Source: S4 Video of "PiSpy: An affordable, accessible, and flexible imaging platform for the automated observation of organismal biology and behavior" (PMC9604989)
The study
The authors build a low-cost camera system from a Raspberry Pi computer and Pi Camera, run through a graphical interface, and try it on a range of organisms, including fly larvae, crayfish, bean plants, ants and bacteria.

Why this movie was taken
It is the small-scale time-lapse test of the system. The soil bacterium Bacillus mycoides was isolated from soil from Middlebury, Vermont; one large colony was used to inoculate a fresh TSA+G (Trypticase Soy Agar + glucose) plate in four places. A single plate is filmed in ordinary colour images, with no stain, fluorescent marker or comparison treatment. Images were taken every 5 min for 95 h and joined into a video at 29.97 frames per second. The file has 1129 frames. No clock or scale bar is printed; plate size and temperature during filming are not given.

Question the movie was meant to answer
What happens on the plate over time at and around the four inoculation sites, and how does its appearance change?

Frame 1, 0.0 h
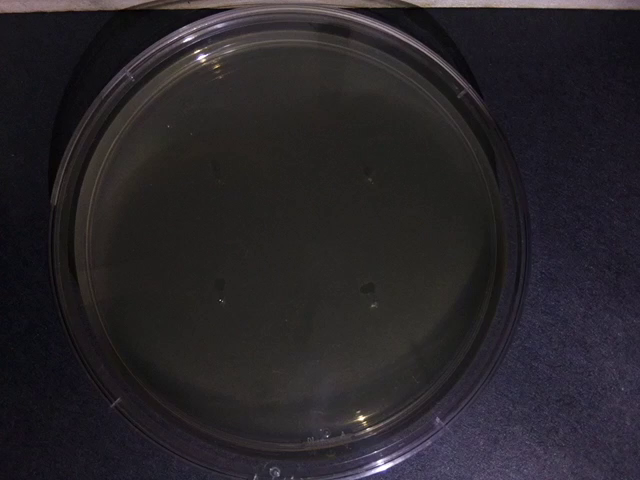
The system is a surface culture of *Bacillus mycoides*, a Gram-positive, spore-forming soil rod of the *B. cereus* group. In other work, this species is described as non-swimming: its cells divide but stay joined end to end, so growth pushes out long chains. The chains bundle and curve in a strain-specific direction, building a branching, root-like (rhizoid) colony that explores the agar by elongation rather than by swarming. Trypticase soy agar supplies peptides, and the added glucose is a readily used carbon source. With no label, contrast comes from light scattered by packed cells against the dark background, so brightness reports roughly where biomass is dense.

Four founding populations of one isolate now share a finite plate. The film can show when each breaks out, how its front advances, and what happens when neighbouring colonies meet or nutrients run down.

At present the culture is at its starting point. The inocula are only tiny pale specks in a rough square, the upper-left one barely visible, and no filaments or halo extend from them. The dark spots beside them are probably shadows or marks on the agar or plate. The transferred cells are probably adjusting to fresh medium, but any early division would be invisible at this scale.

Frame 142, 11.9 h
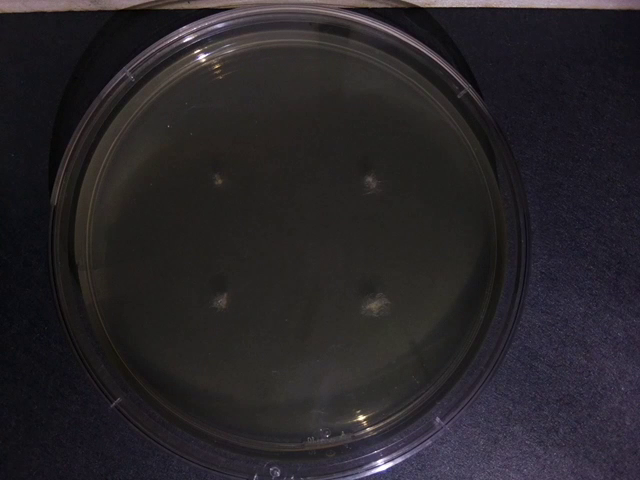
All four founding populations have come out of their visible lag and are building colonies. For about the first 4 h the inocula barely changed. By about 6 h the lower-right one was broadening, and since then all four have enlarged into pale tufts. In the larger ones the edges are ragged and wispy rather than smoothly round, an early sign of the rhizoid habit: chains of joined cells are probably elongating and buckling outward onto fresh agar, though single chains are not resolved.

The quiet period need not mean that no cells divided. Cells first retool for the new medium, and several doublings can pass before enough biomass scatters light.

The colonies are out of step, with the lower-right largest and the upper-left, the faintest at the start, still smallest. Because they are one isolate on one plate, unequal inoculum size or viable cell number is the likely cause. They remain far apart, so there is no sign yet of mutual influence.

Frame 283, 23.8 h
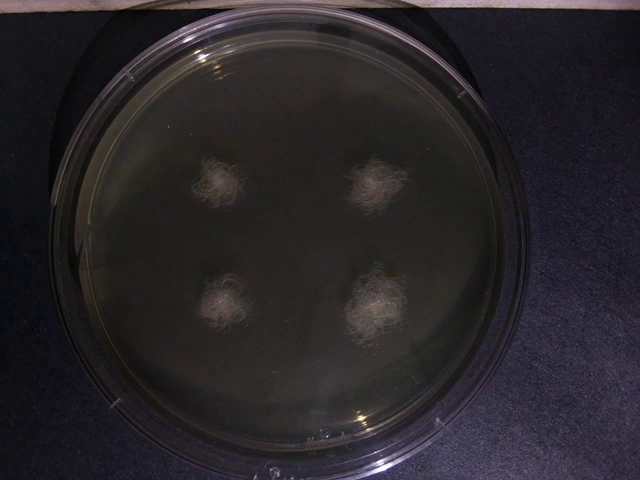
All four colonies are now in active outward growth, and the rhizoid form is unmistakable. Each has become a whorl of curved filaments around a paler, denser core. The visible strands are probably bundles of many cell chains. As joined cells elongate and divide, the chains lengthen, buckle and bend, carrying the edge onto fresh agar without swimming. The bundles bend the same way in all four colonies, clockwise on the way out as filmed, most clearly in the two upper ones from about 16 h. In other work the handedness of *B. mycoides* bundles is fixed by strain (PMC3445799), so a shared bend fits four founders from one isolate.

The margins advanced without a pause and quickened by roughly a third after about 20 h. The upper-left colony has gained about as much radius as the lower-right one and now roughly matches the lower-left. This supports unequal starting inocula rather than different growth abilities. A modest rise rather than runaway expansion would fit growth that advances the edge mainly in a peripheral zone where nutrients and oxygen are plentiful.

The gap between the two right-hand colonies has narrowed to between half and two-thirds of its starting width, but their facing edges still put out filaments, so no inhibition is evident.

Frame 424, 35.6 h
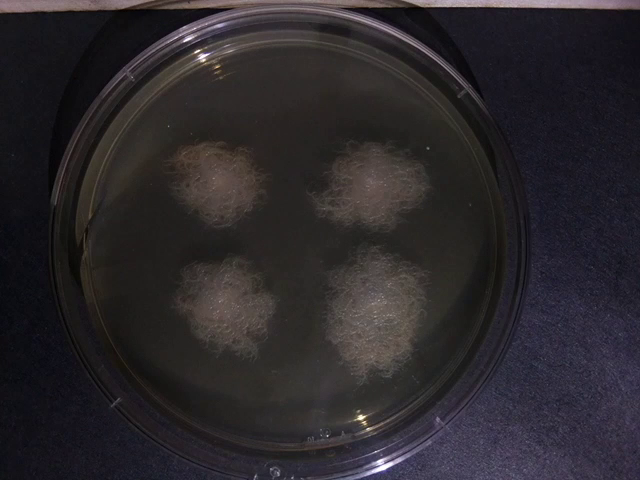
All four colonies are still spreading while their interiors thicken. Their widths have roughly doubled without an obvious stall, so nutrients still support growth at the margins. The cores have merged into felted mats, with strands distinct mainly at the rim. Chains probably keep elongating, branching and overlapping behind the front, raising cell density there.

Spread is now clearly uneven. The upper-right colony sent a tongue of filaments toward its upper-left neighbour by about 28 h, and the lower-left one has grown lobed. Bundles probably extend further where chains happen to align, while growth between them lags.

The gap between the two right-hand colonies has shrunk to about a quarter of its starting width, yet neither is visibly held back. The lower-right colony advanced about one and a half times as far on its outer side as toward this neighbour, but its facing edge kept pace with its two side edges. The upper-right colony advanced toward its neighbour at least as far as away from it. The long outer reach therefore looks more like uneven bundle growth than mutual restraint, and no shared depletion or inhibitor is needed to explain the spread so far.

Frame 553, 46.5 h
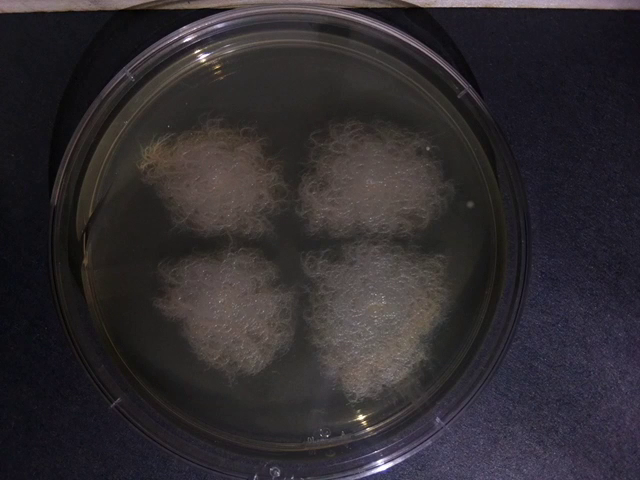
The colonies are still spreading, but where upper and lower sisters face each other their growth has slowed, leaving a dark cross of nearly bare agar. Until 35.6 h these facing edges kept pace with the free edges; since then they have advanced only about three-fifths as far. The left-hand pair shows the slowing at least as clearly as the right-hand pair. Because all four colonies now show the bias, chance bundle direction is a weak explanation.

The side-to-side gaps were wider and kept closing at full speed, so the slowing probably acts at short range. Distance may not be the whole rule, because those fronts did not slow even at separations where the left-hand pair had. Overlapping nutrient depletion is the simplest cause. Secreted inhibitors, known between sibling colonies of *Paenibacillus dendritiformis* (PMC4773401), are also possible. The block is incomplete: from about 41 h a wisp of filaments crosses the left-hand gap. Colony shadows fall into the gaps between upper and lower sisters and make them look emptier than they are.

The mats are now more continuous, probably through branching and infilling. A small round spot beyond the upper-right colony, first a pinpoint at about 35 h, is enlarging and may be a separate colony or contaminant. A second pinpoint nearer that colony, present since about 21 h, has stayed tiny and could be a droplet.

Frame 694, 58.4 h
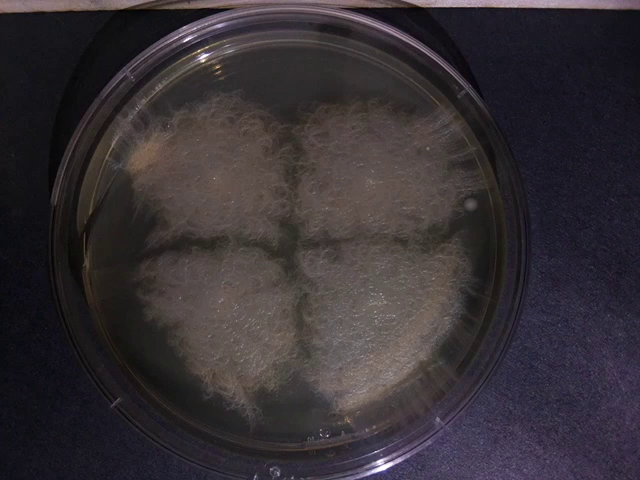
The four colonies are filling the remaining open agar and becoming separate sectors of the plate, because their free margins keep advancing while their facing margins come nearly to a halt. On the left, the facing edges moved only about a third as far as the free ones. The lower-left colony extends its tip well toward the rim, and the upper-left one pushes out on its far side. The lower-right colony fills its outer flank into an arc along the dish wall, where agar is running out; radial streaks there are probably wall reflections, so I don't count them as growth.

The side-to-side gaps kept closing until about 50 to 54 h, when the fronts all but touched, and have since stayed as narrow, filament-fringed seams. The seams are thinly occupied rather than bare: they have brightened by roughly a third to a half as much as the mats, probably because stray filaments enter them and then fail to thicken. That fits a short-range restraint, but it cannot separate shared nutrient depletion from a secreted inhibitor. Continued outward growth argues against plate-wide starvation.

The small spot beyond the upper-right colony has roughly doubled in width, making a separate colony likelier than a droplet. Its smooth, round, non-rhizoid outline suggests a contaminant or a variant.

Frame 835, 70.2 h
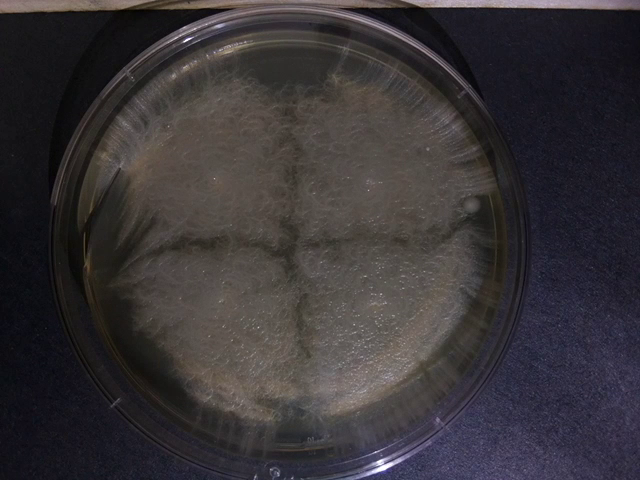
The four colonies are using up the last open agar: their outer margins keep growing while most of the facing edges stay nearly stalled. The lower-left colony's tip reached out first, then filaments beside it caught up, turning a pointed margin into a broad arc along the dish wall. Bundles probably lead, and branching growth fills the agar between them. The upper colonies also advanced toward the far rim. On the upper-left colony's outer flank, growth takes a new form: a fan of straight, nearly parallel bundles runs toward the meeting point with the lower-left colony. In other work, *B. mycoides* bundles lose their curl and align on strained agar (PMC3855686), so stress in the gel near the wall is a possible cause, though a curved agar edge could stretch their image.

The older dark cross narrowed only a little, though the same colonies could still elongate elsewhere, so the restraint remains local. It is not absolute: below the lower pair's seam, a wide notch filled and filaments now appear to bridge it, leaving a small dark pocket near the rim. Those fronts met later, so local nutrients or inhibitor levels may have differed.

Strands are harder to pick out in all but the lower-right mat, but the mats no longer brighten, so net thickening has probably nearly ended. The round spot, still smooth, is about a third wider as the upper-right colony closes around it. Sporulation in the older cores is plausible but cannot be seen here.

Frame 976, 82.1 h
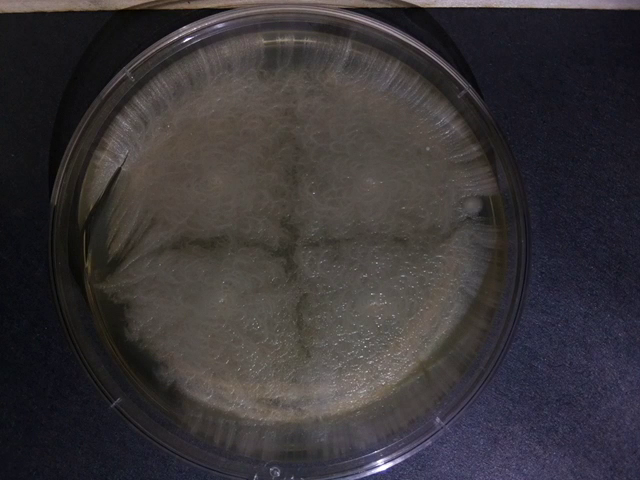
The four colonies have nearly run out of open agar, so growth is now confined mostly to the last gaps near the rim. The upper pair's outer notch shrank gradually as filaments extended into it. The radial streaks that now ring it are probably wall reflections, so they exaggerate the advance. The lower pair filled most of their small pocket early in the interval, joining their outer mats, while the lower-left colony kept moving toward the wall at about half its earlier pace. The upper-left colony's straight bundles lengthened and multiplied in the wedge beside the wall.

The older cross stays recognisable, with only slight softening, even though the same colonies still fill gaps elsewhere. That fits lasting local depletion or inhibitor build-up along the early fronts, and shows no sign that touching mats restart growth there. The later-meeting outer margins again joined more readily, although in *Bacillus subtilis* sibling colonies that look merged can simply abut (PMC8522905).

The round spot enlarged more slowly, mainly into the agar on its rim side. The dark patch there keeps nearly the tone of uncolonised agar, so it is probably bare ground that the spot shelters from the mat; whether it also inhibits or depletes its surroundings is unknown. The mat interiors dimmed slightly, so they show no sign of further net growth in the older areas.

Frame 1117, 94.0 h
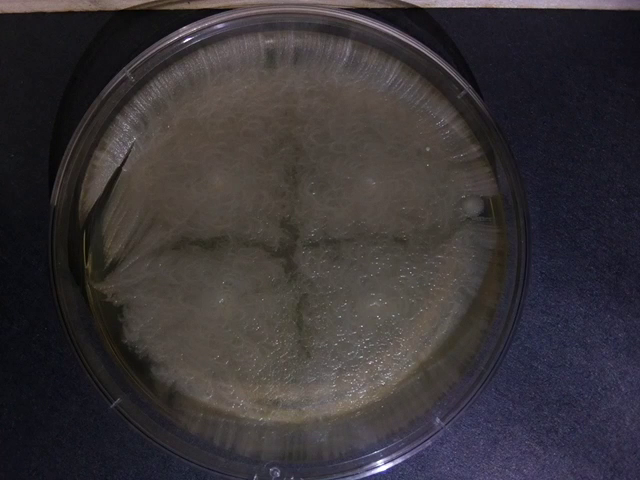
The culture is settling toward a plateau: the four colonies have covered nearly all the agar, and what visible growth remains is confined to the rim. The upper pair's outer notch has almost closed, and the upper-left colony's filaments edge further into the wedge of bare agar beside the wall. The lower-left margin was the last to slow: it kept advancing nearly as fast as in the previous interval and eased off only after about 90 h, while bare agar still lay ahead of it. Wall reflections still blur exactly where these edges end.

The mats look hazier, with fewer distinct strands, but they have also dimmed, by about 4% since 82.1 h and nearly a tenth since 58.4 h, while the paper outside the dish has not. Dimming argues against continued thickening. The chains may be settling, wetting or lysing, although moisture on the lid could also veil them. Lack of space explains most of the halted spread, and falling nutrients may explain why even the last open margin slows. Some cells may be sporulating, but this view cannot show it.

The cross persists after about two days; only its upper arm has softened a little. The early fronts therefore left a durable local restraint, although depletion and inhibition remain unseparated. The round spot widened by only about a tenth. Its identity would need subculture, and fresh medium could test whether the seams are starved.

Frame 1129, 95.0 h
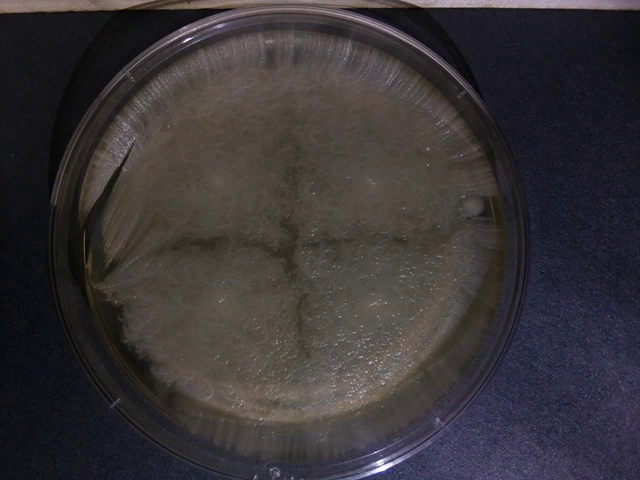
The culture did not visibly change in this last hour. The outer filaments hold their positions beside the remaining wedge of bare agar, the cross between the four colonies keeps its outline, and the round spot stays the same size. Slight shifts in tone across the mats are no larger than frame-to-frame flicker, so I don't read them as thickening.

This fits the plateau suggested at 94.0 h, but an hour is too short to prove it, because the rim was already creeping so slowly that further growth could go unseen. A still mat is not necessarily an inactive one: cells may be living on leftover nutrients, sporulating or lysing, none of which this view can show.

The movie therefore ends with four sister colonies that spread as rhizoid mats, nearly filled the plate and left durable seams where they first met. Whether depletion or an inhibitor maintains those seams remains open.

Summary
*Bacillus mycoides* colonises agar without swimming: in other work, its dividing cells stay joined in chains that lengthen, bend and bundle, producing rhizoid colonies. Here, the four founding populations barely changed for about 4 h, then became ragged tufts by 11.9 h and filamentous whorls by 23.8 h, all curling the same way. Their starts were staggered, probably because the inocula differed in size or viability. Loose margins led, while interiors thickened into mats, probably through branching and overlap.

Until about 35 h, edges facing a neighbour advanced as far as free ones. From 35.6 to 46.5 h, facing fronts of upper and lower sisters slowed to about three-fifths of the free-edge advance, while side-to-side fronts slowed only on near-contact at about 50 to 54 h. The colonies became sectors separated by a dark, thinly occupied cross, clear by 58.4 h. Between 58 and 82 h they filled most of the remaining agar, and some later-meeting outer margins joined. The mats stopped brightening by about 58 h and then dimmed slightly. By 94 h, growth was confined to the rim, the lower-left margin slowing last; the final hour showed no visible change. Space had nearly run out, and nutrients had probably fallen. The cross persisted, its upper arm softened.

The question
The movie answers clearly what visibly happens at the four sites, but only partly why. Each inoculum, a speck at 0.0 h, grows into a separate filamentous colony (23.8 h), then into a dense mat restrained toward its neighbours (58.4 h). At 82.1 h the plate is nearly covered, and by 95.0 h only small bare areas and the thin seams remain. Early growth below the camera's resolution is missed, and shadows and wall reflections blur the seams and final margins. Rates in millimetres cannot be given without a scale, and the uncertain time step limits precise timing. The frames cannot identify the cause of the seams or show sporulation.

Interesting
1. Sister colonies left lasting seams where they met early, yet some later-meeting margins joined. Local depletion or a secreted inhibitor could explain this; in *B. subtilis*, nutrient limitation alone can suffice, and colonies that seem to merge may only abut (PMC8522905). I am confident of the pattern, unsure of the cause. Vary colony spacing and nutrient level, transplant seam agar beneath fresh cells, and compare its nutrients and secreted molecules with those of open agar.

2. A smooth, round spot appeared beyond the upper-right colony at about 35 h and grew ever more slowly to the end, with bare agar left on its rim side. It is probably a contaminant or non-rhizoid variant that blocks or restrains its neighbours. Subculture and sequence it, then grow it opposite *B. mycoides*.

3. From about 58 h, the upper-left colony's flank near the wall sent out straight, parallel bundles instead of curls. Strained agar straightens this species' bundles in other work (PMC3855686), but a curved agar edge could distort the view. My confidence is low; compress or relieve the agar on purpose.

4. The lower-right mat looks more beaded and glistening than the others from about 35 h, increasingly until about 82 h. It could be wetter or richer in matrix, but it lies in the brightest light, so my confidence is low. Rotate the plate, remove the lid, and compare matrix stain and spore counts between colonies.

